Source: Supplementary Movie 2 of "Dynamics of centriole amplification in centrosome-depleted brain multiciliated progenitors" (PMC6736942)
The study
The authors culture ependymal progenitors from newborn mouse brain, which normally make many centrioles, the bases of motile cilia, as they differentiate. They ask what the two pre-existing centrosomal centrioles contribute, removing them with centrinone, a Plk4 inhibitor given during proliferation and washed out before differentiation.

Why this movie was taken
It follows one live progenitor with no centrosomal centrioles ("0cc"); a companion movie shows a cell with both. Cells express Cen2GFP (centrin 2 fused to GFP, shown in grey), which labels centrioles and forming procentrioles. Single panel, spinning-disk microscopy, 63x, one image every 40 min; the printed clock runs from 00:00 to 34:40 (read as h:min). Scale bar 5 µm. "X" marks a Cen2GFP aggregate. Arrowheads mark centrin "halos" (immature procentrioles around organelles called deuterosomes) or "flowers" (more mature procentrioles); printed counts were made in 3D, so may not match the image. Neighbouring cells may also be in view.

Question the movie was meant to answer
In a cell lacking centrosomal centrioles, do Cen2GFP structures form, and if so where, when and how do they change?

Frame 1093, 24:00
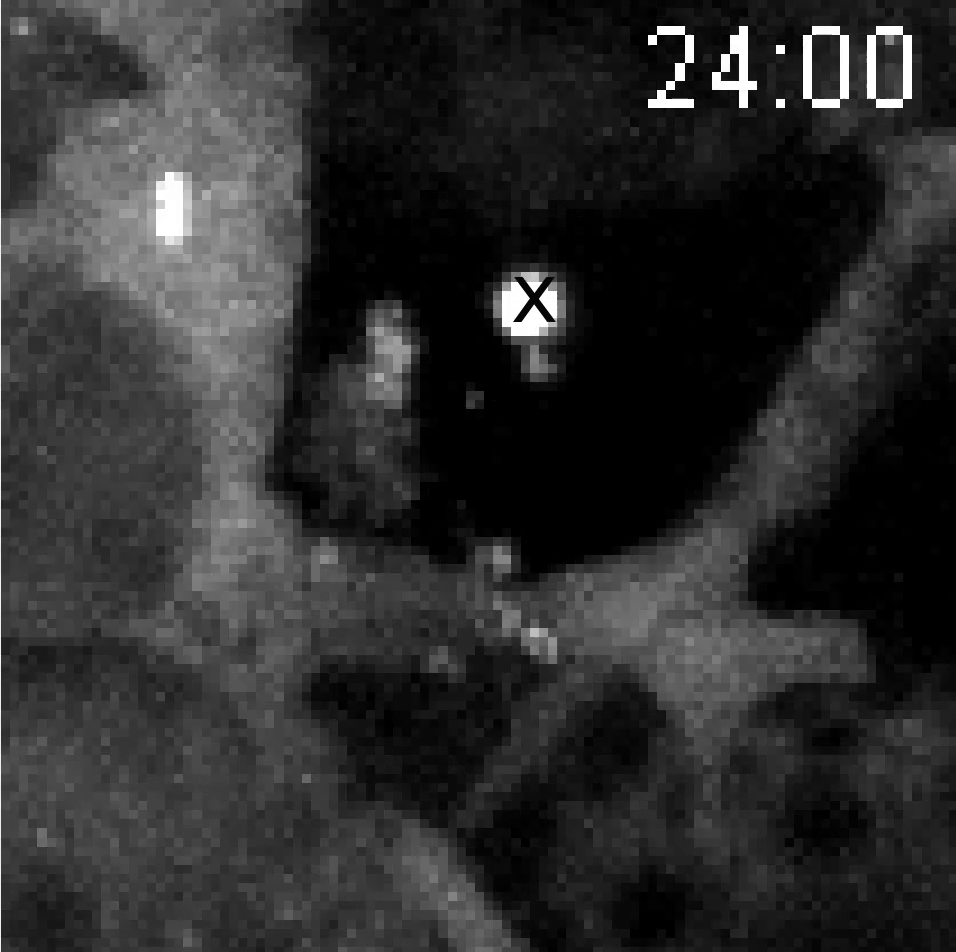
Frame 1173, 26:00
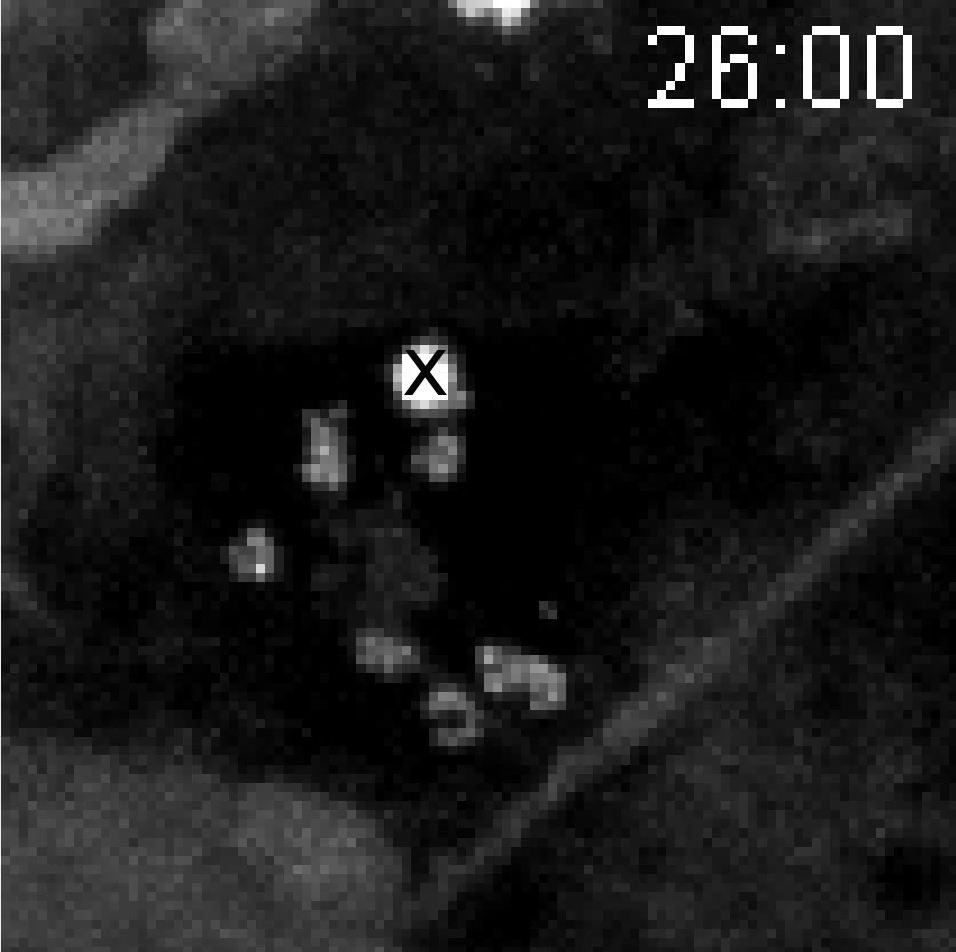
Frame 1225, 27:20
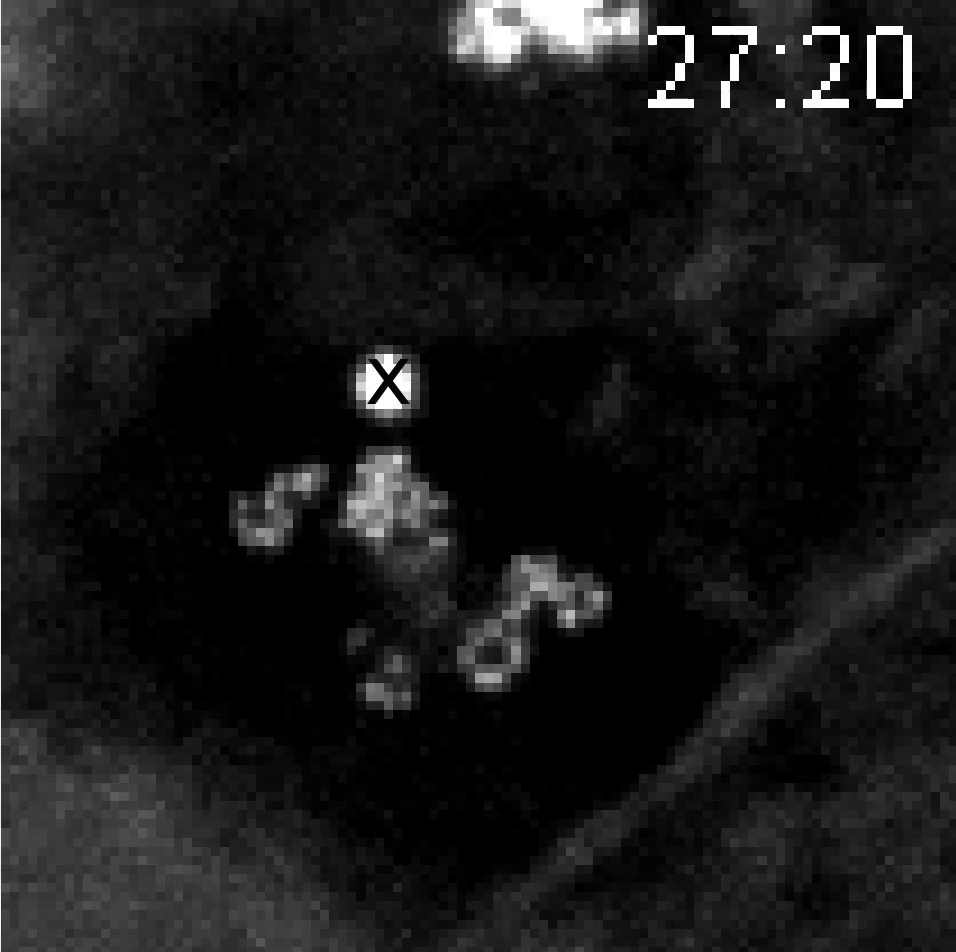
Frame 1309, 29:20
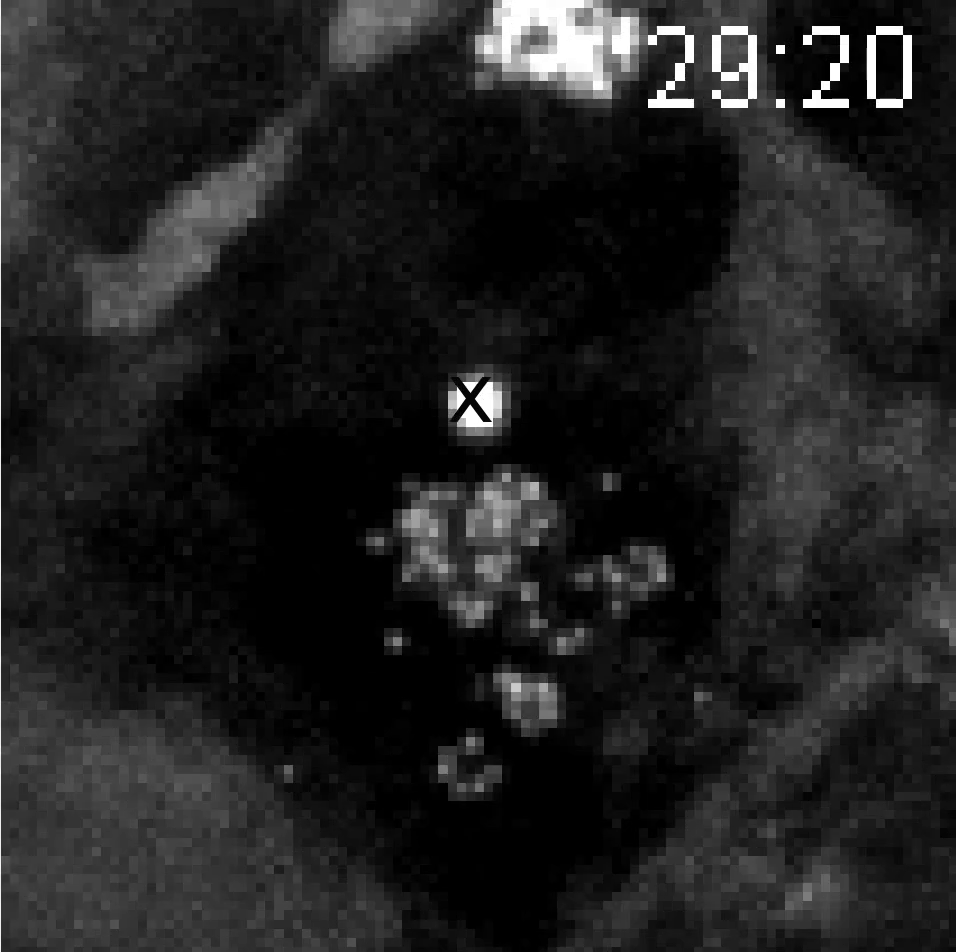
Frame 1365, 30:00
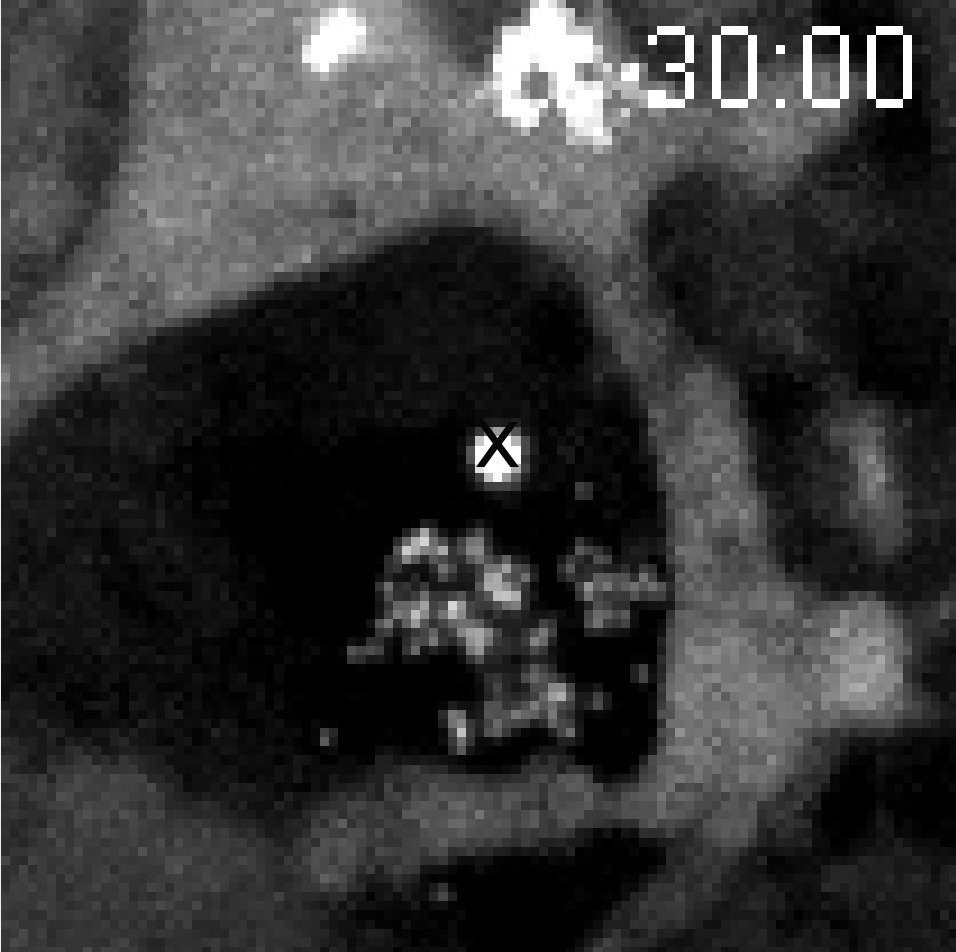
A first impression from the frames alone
Procentriole groups encircle the pool, then fall inward across its site as it disappears. Seen: at 24:40-26:00 the groups form a rosette around a faint pool, with a nearly empty centre. By 28:00 flowers lie across that centre, and by 29:20 the haze cannot be distinguished and the set is compact. The inward shift starts before the neighbour's tight squeeze at 30:00. Inference: the pool may be a condensate-like territory that excludes loaded deuterosomes or holds them at its surface, so its dissolution at G-phase, possibly through mitosis-like kinase activity, lets the flowers collapse inward. This would be a spatial role for an acentriolar pool beyond feeding procentrioles. Projection of a shell of flowers could give a similar look.

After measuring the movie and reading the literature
Centriole clusters ring a cloud, then draw in
In one filmed cell without its original centrioles, clusters of new centrioles sit around a faint centrin cloud and then draw closer together over it, but the cloud is still visible and hardly changed while they do so, so the movie does not show that loss of the cloud lets them fall in.

What could not be tested: 3D distance, more 0cc cells, the nucleus, microtubules and kinase inhibition. The one test of timing that the movie allows came out against the reader's claim.

New centrioles in brain multiciliated cells form in clusters on deuterosomes. In this single cell, stripped of its original centrioles, the clusters ring a faint centrin cloud. From 24:40 to 26:40 no cluster centre lies within about 1.9 µm of the cloud centre, emptier than random placement in the same outline (p 0.001-0.007 in four consecutive, non-independent images). Then they tighten: spread falls from 3.61 to 2.56 µm between 26:40 and 28:00. The fall survives jittered marks and dropped clusters (99.9% of trials) and an automatic mask at two thresholds. Distance to the cloud centre itself is less certain; its ranges overlap.

The cloud does not vanish over that interval. Its brightness is 27 units at 26:40 and 30 at 28:00, its area 6.3 and 5.7 µm². The larger loss, at about 24:40, left the ring wide. Later, flowers hide the site, so late loss cannot be measured or excluded. The compact set at 29:20 follows the printed D-Phase at 28:40 and is no tighter than at 28:00.

One control cell, with both centrioles, shows no clean ring but does show a threshold-dependent inward shift around G-phase, which partly reverses.

The source paper shows 0cc deuterosomes around the PCM cloud, including a G-phase cell whose Cdk5Rap2 cloud persists, and states that halos and flowers move back toward the centrosomal region. It does not plot this over time for a 0cc cell. The nearest other paper opened, a preprint, reports microtubule- and dynein-dependent oscillation and a collective move to the nucleus at the A-to-G transition; when nocodazole dissolves the cloud, deuterosomes move away, though the drug also removes their tracks.

Most likely this is ordinary deuterosome traffic (about 70%, mechanism inferred). A rolling or flattened shell is the main rival (about 20%): deuterosomes lie at many depths around the nucleus in the paper's reconstructed 0cc cell, but shrinkage along both axes argues against a simple turn. Collapse on loss of an excluding cloud is about 5%, cell squeeze about 5%. What is left as new is small: G-phase tightening toward a persisting cloud, seen in 1 of 1 0cc cell.

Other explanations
1. Projection or rolling of a shell of flowers: about 20% as the main cause. For: flat display of stacks with 0.7 µm steps; the paper's EM-reconstructed 0cc cell has deuterosomes at many depths around the nucleus (Fig. S2), so a shell can look like a ring. Against: both in-plane axes shrank and hull area fell 42%, which a simple rigid turn does not readily give. Not excluded without stacks.

2. Pool as an excluding condensate whose dissolution causes collapse (the reader's reading): about 5%. For: empty centre at 24:40-26:40. Against: haze almost constant across the shift; the large drop at 24:00-24:40 gave no collapse (though the 24:00 value is affected by an overlapping neighbour); bright structures overlie the pool at 18:00, possibly above or below it; PCM cloud present in a fixed 0cc G-phase cell; in the preprint, nocodazole dissolves the cloud and deuterosomes move away, although it also removes microtubules. A late, hidden loss after 28:00 cannot be excluded.

3. Neighbour squeeze or shape change: about 5%. Against: wide dark area around the flowers at 27:20-28:00, tight squeeze at 30:00. May add to the 30:00 value.

Bleaching or clipping of blacks may cause part of the slow pool dimming; it does not explain the shift.

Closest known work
PMC6736942 (source, opened): same cell, deuterosomes around an acentriolar PCM cloud, return movements described in 2cc cells. No time course for one 0cc cell.

PMC13142301 (bioRxiv preprint, opened in part): same cell type; cloud of centrin, DEUP1 and PCNT, outward migration, in-and-out movement (13/15 cells for later deuterosomes), collective relocation to the nucleus at A-to-G, microtubule/dynein dependence. Differs: passages read concern cells with centrosomes, and relocation is to the nucleus, not over the cloud.

Abstracts only: PMC9307276 (dynein-driven PCM clustering without centrioles); PMC7904937 (fibrogranular material touching deuterosome-procentriole complexes). Al Jord 2014/2017/2019, cited for the A-to-G relocation, were not opened.

Left as new: only the measured G-phase tightening in one 0cc cell while the cloud is still visible.

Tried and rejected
Duplicate images: each is held about 30 file frames. Haze segmentation fails at 16:40 and once flowers overlap, so no time of pool loss is claimed; the rise after 29:20 in a check is flower overlap. A context picture in a check failed; checks cover it. At 24:00 a neighbour overlaps the cell, so its distances are unreliable. Jitter plus drop-out test supported the tightening, weakened the distance-to-pool claim and left the A-phase swing unproven; the probability of ordinary traffic was lowered from 80% to 70% and projection raised to 20%. Control values depend on threshold and are used only for direction.

